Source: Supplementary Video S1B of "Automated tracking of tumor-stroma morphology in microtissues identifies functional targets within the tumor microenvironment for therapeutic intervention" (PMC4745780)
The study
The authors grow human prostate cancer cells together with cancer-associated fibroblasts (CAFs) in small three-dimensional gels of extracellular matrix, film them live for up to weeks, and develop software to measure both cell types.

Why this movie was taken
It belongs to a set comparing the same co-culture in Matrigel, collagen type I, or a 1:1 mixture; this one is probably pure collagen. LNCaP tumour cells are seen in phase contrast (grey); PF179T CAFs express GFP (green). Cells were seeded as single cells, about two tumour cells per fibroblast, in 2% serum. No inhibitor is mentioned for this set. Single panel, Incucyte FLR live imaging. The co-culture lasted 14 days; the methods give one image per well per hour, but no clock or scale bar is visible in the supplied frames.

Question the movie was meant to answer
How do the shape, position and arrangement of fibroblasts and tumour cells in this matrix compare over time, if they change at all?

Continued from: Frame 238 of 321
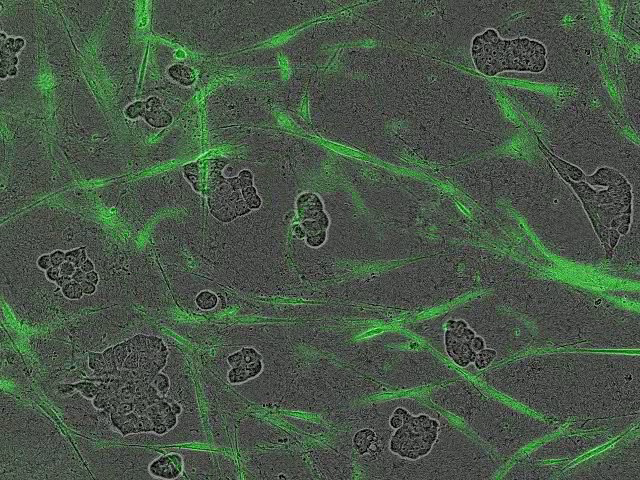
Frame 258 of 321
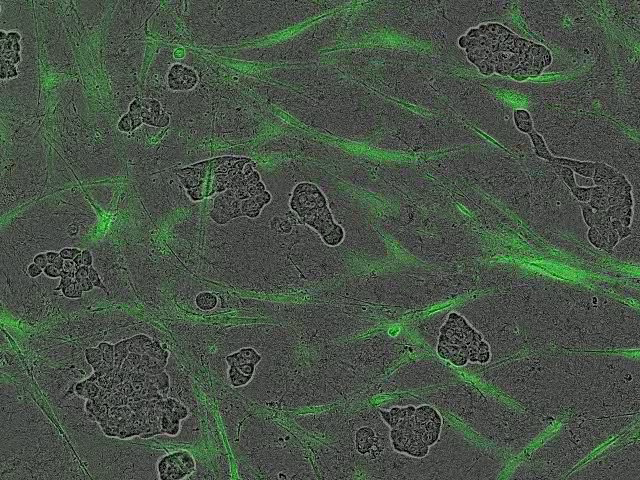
The far-right tumour cluster turns its drawn-out upper tip into a chain of cells that outlasts the fibroblast contact. At frame 241 the leading cell is a spindle lying end-to-end with a GFP-positive strand. The chain is remade as it extends: at 243 to 244 its links thin to threads and single cells round up beside the cluster, through tension loss or mitotic rounding, and by 245 they are rejoined. By then the strand has left the tip, yet the chain stays extended; its front cell blunts by 248 and is rounded by 258, linked by narrow necks. Traction may have started the extension, but matrix adhesion, tumour-cell movement or rearranged cell-cell junctions probably maintain it. The lower point blunts by 248, so not every protrusion is held.

The lower-right group smooths by 245 with fibroblasts still alongside, weakening my idea that contact loosens cohesion. The large lower-left cluster's jagged projection shortens and blunts by 258. The central teardrop extends a lobe and leaves a small granular body behind, perhaps a dying cell.

Among the fibroblasts, one at the left becomes star-shaped, and a round GFP-positive body appears at the lower-right junction by 255, through mitotic rounding, detachment or death.

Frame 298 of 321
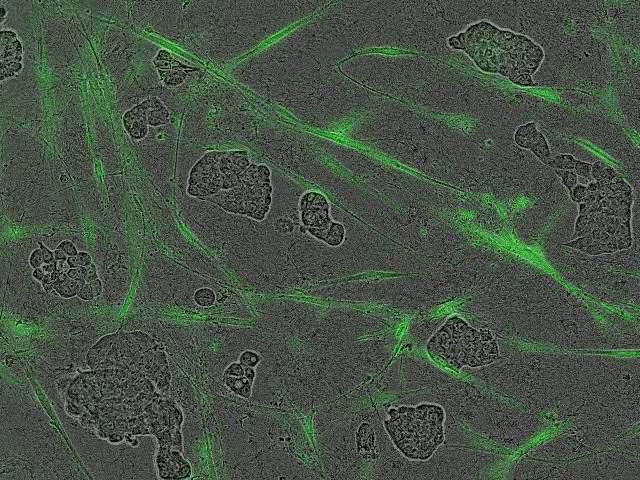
The tumour clusters are still enlarging by meeting. The large lower-left cluster sends cells toward the separate cluster at the lower edge; a bridge joins them by frame 291 and lasts to 298. Division, spreading and new cell-cell adhesion could all contribute.

At the far right, one of the two strands linking chain to cluster is broken only at frame 265, with a bright-edged round cell by the gap, and is whole again at 266. So brief a rounding fits a cell letting go of its neighbours for about an hour, by mitotic rounding or loss of tension, not lasting separation. The chain then shortens and thickens, while the cluster's base flattens and grows sharp points by 298. No GFP touches these points, but the lower-left one is aimed at the branched fibroblast, which from 291 holds faint arms out toward the cluster, so a fine attachment is as plausible as active protrusion.

Fibroblasts align end to end into a long diagonal band across the upper field. A small tumour cluster beside it turns from round to angular, probably through adhesion or traction. The round GFP-positive body at the lower-right junction elongates by 271 and is replaced by spread fibroblast by 285, making death less likely than I suggested, though division isn't resolved.

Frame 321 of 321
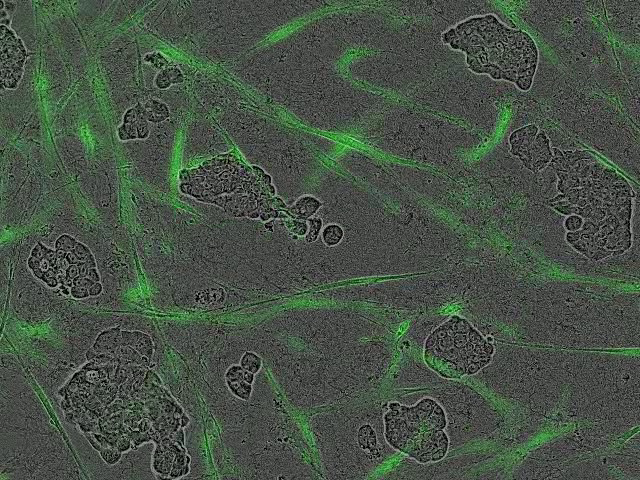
The fibroblasts finish beside a closing gap between neighbouring tumour groups, and probably help to close it. One slides along the edge of the left-central cluster by frame 309 and enters the gap to the teardrop by 313. The cluster then tapers into that gap, and by 321 a GFP-positive strand runs through a chain of tumour cells joining the two, as the teardrop breaks into separate cells. Adhesion plus traction explains this best. At the lower edge, patchy green signal rises inside a lobed cluster from 309; a fibroblast entering or overlying it is likely, but part may be the diffuse glow that thick clusters acquire late even where fibroblasts stay round, as in the companion Matrigel film.

The far-right cluster closes its gaps and loses its long points by 317, then shows a rounded cell, possibly mitotic. A small GFP patch in its notch from 302 weakens my reading that its points lacked fibroblast contact. The nearby three-armed fibroblast abruptly gives up its body and downward arm between 313 and 316. A lone tumour cell turns granular by 313, probably dying.

Overall, single cells have become aligned, shifting fibroblast networks around enlarged tumour clusters.

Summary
Fibroblasts (PF179T, GFP) and LNCaP tumour cells handle the same matrix differently. Times assume one frame per hour. Fibroblasts began spreading by frame 5 (about 4 hours), and about half of the GFP-positive bodies were elongated by frames 8 to 13, two-thirds by frame 63. They then migrated by extending a front and releasing the rear later, entered open gel by frame 95 (day 4), and linked into shifting networks from frames 130 to 147. GFP-covered area rose from about 3% to 15% of the field by frame 100 to 140, then levelled off; positions also changed more slowly late than around day 4. Integrin adhesion and actomyosin contraction probably drive this, though neither was labelled. Tumour cells stayed near where they were embedded and formed doublets, then clusters, mainly by division, with E-cadherin the likely glue; the lower-left cluster's area grew about fivefold from frame 100 to 238. Clusters stretched, compacted and became lobed, usually with a fibroblast near the stretched tip, sometimes with none in contact. From frames 180 to 192 (about day 8) neighbouring clusters also joined, as they did again by frames 291 and 321. By the end (about day 13) aligned fibroblasts ran between large, irregular tumour clusters. Some tumour cells blebbed and recovered; a few broke up, probably dying.

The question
Shape and arrangement clearly change in this matrix, and the two cell types diverge. Fibroblasts go from round (frame 1) to migrating spindles (frame 95), branched cells (frame 180) and long aligned bands (frame 321). Tumour cells go from rounded singles to compact groups (95 and 130), lobed clusters (180) and large angular masses (321). Fibroblasts travel widely, whereas tumour clusters mostly remain local until growth and meeting close the gaps. The companion films show that the matrix matters. In the one listed first, Matrigel, fibroblasts stay round throughout (under 20% elongated at any frame measured) while tumour clusters still enlarge, become lobed and meet. In the one listed third, the mixture, fibroblasts first become star-shaped and are mostly elongated only by about frame 200. Round fibroblasts in Matrigel and the file order both support collagen here. Tumour growth, lobing and joining therefore don't need spread fibroblasts. Fibroblast traction remains plausible for the long, directed points, but the films differ in matrix too, there is no fibroblast-free control in this gel, and depth is unresolved. The background texture barely shifts over days, so bulk contraction is not seen, though that texture may not lie in the cells' plane.

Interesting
1. Tumour groups deform reversibly with fibroblast contact. The upper-right doublet went from about 1.5 times longer than wide to nearly 5 as a fibroblast passed (118 to 120), then relaxed over about five frames after separation. The far-right taper appeared, shortened and returned as a fibroblast came, left and came back (157, 168, 180). A spike on the left triplet (145) had no fibroblast nearby. Elsewhere, carcinoma E-cadherin binds fibroblast N-cadherin strongly enough to bear force (PMC5497824). The deformation is clear, pulling is likely, active tumour shape change not excluded. Traction microscopy, laser cutting of the fibroblast and myosin inhibition in each cell type would separate them.

2. Clusters enlarge by joining (180 to 192, 291, 321), twice with a fibroblast at the gap. Mixed-clone tumour masses could result. Joining is fairly certain; fibroblast guidance is a guess, since clusters also meet in Matrigel among round fibroblasts. Two-colour tumour cells, with and without fibroblasts, plus E-cadherin blocking, would test it.

3. Growth is uneven. A lone cell left of centre stays single from frame 95 to 310, about nine days, and turns granular at 313, while the lower-left cluster becomes many-celled. Quiescence, damage or local fibroblast signals could explain this; confidence is moderate. A cell-cycle reporter, a death dye and fibroblast-distance measurements would help.

